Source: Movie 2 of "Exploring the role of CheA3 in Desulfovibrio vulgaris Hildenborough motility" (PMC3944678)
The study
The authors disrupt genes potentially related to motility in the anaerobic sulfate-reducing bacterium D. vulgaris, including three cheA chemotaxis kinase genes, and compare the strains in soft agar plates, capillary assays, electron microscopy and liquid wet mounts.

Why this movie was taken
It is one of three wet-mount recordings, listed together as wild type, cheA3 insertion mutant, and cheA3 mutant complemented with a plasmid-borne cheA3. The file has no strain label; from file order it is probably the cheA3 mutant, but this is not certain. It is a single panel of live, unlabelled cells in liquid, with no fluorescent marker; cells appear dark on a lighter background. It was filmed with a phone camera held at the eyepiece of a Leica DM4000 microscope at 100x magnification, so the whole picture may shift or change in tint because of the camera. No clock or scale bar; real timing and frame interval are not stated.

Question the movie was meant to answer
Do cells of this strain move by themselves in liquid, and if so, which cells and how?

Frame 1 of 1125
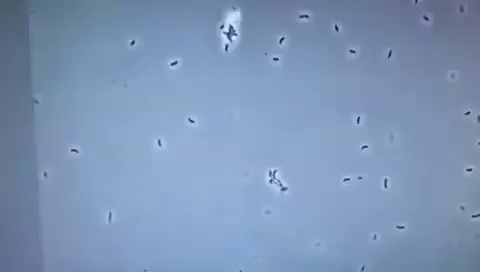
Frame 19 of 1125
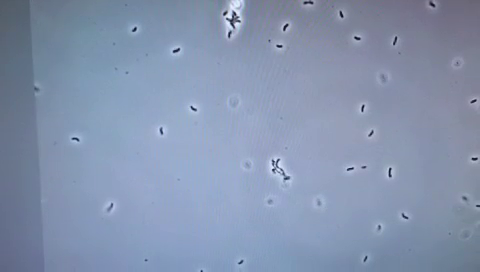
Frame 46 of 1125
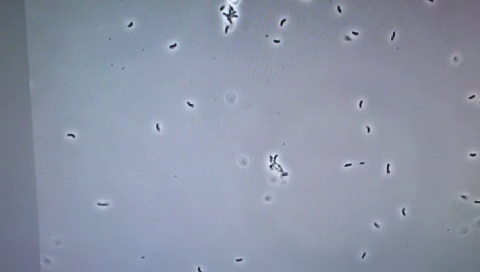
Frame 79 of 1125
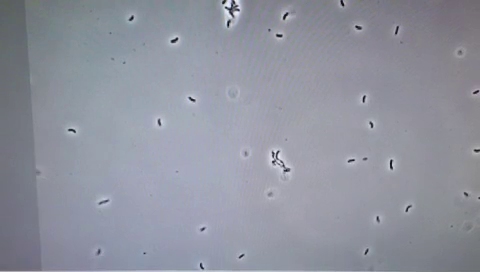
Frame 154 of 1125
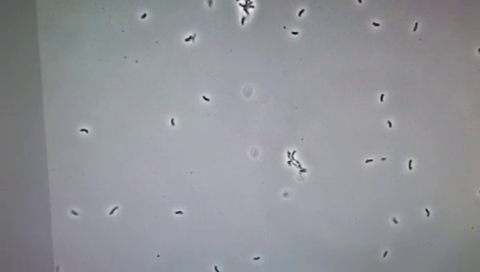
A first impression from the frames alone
An attached cell turns one way for more than five turns, but very slowly. The notes track this rod turning in one sense at about 180 frames per turn, with brief jerks including one of about 35 degrees backward near the end, while most neighbours hold their angle. Thermal turning should wander both ways, so a biased torque is likely, probably a tethered flagellar motor. Tethered cells of well-studied bacteria usually turn about once per second or faster. At any ordinary phone frame rate this cell takes several seconds per turn. That could mean a weakly powered motor in an oxygen-stressed anaerobe, heavy drag from body-glass contact, or a rigid pole being dragged round. The near absence of switching would matter for CheA control, but this is one cell and the strain is uncertain.

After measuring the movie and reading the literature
Stuck bacterium turns slowly one way, off-pole pivot
One curved bacterium stuck to the glass turned about 5.8 times in one direction, slowly, around a point inside its body rather than its tip; one cell of the probable wild-type movie did the same, and a working flagellum turning a dragging body is the likely but untested cause.

Most cells touching the glass stay put, but one curved rod keeps turning. With camera motion removed using the attached cells as landmarks, its angle was followed in 547 of 563 decoded frames, the bend of the body telling head from tail every time. It made 5.8 clockwise turns in the image, at about 187 frames per turn up to frame 1060, with all 35 thirty-frame blocks going forward. It is the only one-way turner among 34 elongated attached sites. Neighbours mostly hold their angle and swimmers head in all directions, so neither camera nor current explains it.

The turning is not perfectly one-way. There are two backward jerks of about 35 degrees, and the second, near the end, is followed by a near-stall from which the film shows no recovery. A late stop or switch cannot be excluded.

Movie1, probably wild type, has one such cell among 14 sites, turning 7.5 times in the same image direction; Movie3 has none among 22. Two of 70 sites, with strain labels inferred from file order, say nothing firm about CheA3.

The first reader's cause, a tethered polar motor, is only partly supported. A steady torque is well shown. But the pivot lies 0.18 body lengths from the centre here and 0.09 in the Movie1 cell, the same in each turn. Shifting the same frames to pivot at the pole returns 0.50, so the measure would have found a polar pivot. In the paper's micrographs the flagellum leaves a pole, so a flat body held only by it should swing about its end. A body lying on the glass, held by a patch inside its outline and pushed round by its flagellum, fits better. This is inference: no flagellum is seen, and no flagellum-less or de-energised cells were filmed.

Slowness needs no weak motor. Drift against wobble gives roughly 106-159 pN nm whatever the frame rate, below one E. coli stator unit at about 250. The wobble is not purely thermal, so this is order-of-magnitude only. At an assumed 30 frames per second, drag would be about ten times that of a free rod, as glass contact would give. Other cells swim briskly, which argues against general oxygen poisoning but does not test this cell.

The paper uses the films only to say that all three strains are motile. Spinning of surface-held, singly flagellated bacteria is known, nearest in Pseudomonas. I found no report for Desulfovibrio, so this is a modest new case of a known kind.

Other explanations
1. Classic polar tether with the body swinging freely: about 10%. For: sustained one-way turning. Against: pivot 0.18 and 0.09 lengths off centre in 2 of 2 cells, by a measure shown to recover 0.5; constant length in this rod speaks against strong tilt (the Movie1 cell is short, aspect 1.7, so its tilt is less certain).
2. Weak motor from oxygen stress as the main cause: about 12%. For: near-stall after frame 1060. Against: many brisk swimmers; drag is enough. Power of this one motor was not measurable.
3. Pilus or other surface torque: about 5%. Not tested; the paper says Flp pili are typically not known to mediate twitching.
4. Alias of fast spinning: about 2%. For: a filmed screen, every second frame decoded. Against: the rod stays sharp, aspect 2.55-2.98 at 5-95%.
5. Unbiased thermal turning: below 1% (35 of 35 blocks).
6. Flow, camera roll or registration: below 1%.

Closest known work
Nearest: PMC6855561 (passages opened). Pseudomonas aeruginosa, unipolar flagellum, tethered by flagellin antibody, spins and mostly stops and lies along the glass. Same: motor-driven spinning of a surface-held, singly flagellated cell, ending in lengthwise attachment. Differs: antibody tether, other species, and no slow off-pole pivot in the passages read.
PMC9568603 (passages opened): surface-held Caulobacter predivisional cells counter-rotate at 25-35 Hz and switch about every second. Same: one polar motor turning a held body. Differs: much faster and switching.
PMC9426426 (passages opened): E. coli stall torque per stator, for scale only.
PMC11784015 (keyword passages opened): D. vulgaris surface attachment; no spinning passage returned.
PMC4817248 (abstract opening only): motor bias in P. aeruginosa.
Searches gave no direct report for Desulfovibrio. What is left as new is only the species, the slow rate and the measured off-pole pivot, in two cells.

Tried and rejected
First blob detection returned nothing, probably a time-out; repeated with a faster background. Movie1 registration failed on an empty last frame, then removed. Large net angles elsewhere, such as 866 deg at (621,295) and -356 deg at (757,179) in this film, were rejected as steady turning: they come from jumps or near-round blobs, with 14 and 12 of 20 blocks one way. Frame rate could not be read: only PNG frames are available. Torque is order-of-magnitude because the spread is not purely thermal. Swimmer speeds are capped by the linking radius. No strain comparison was attempted.

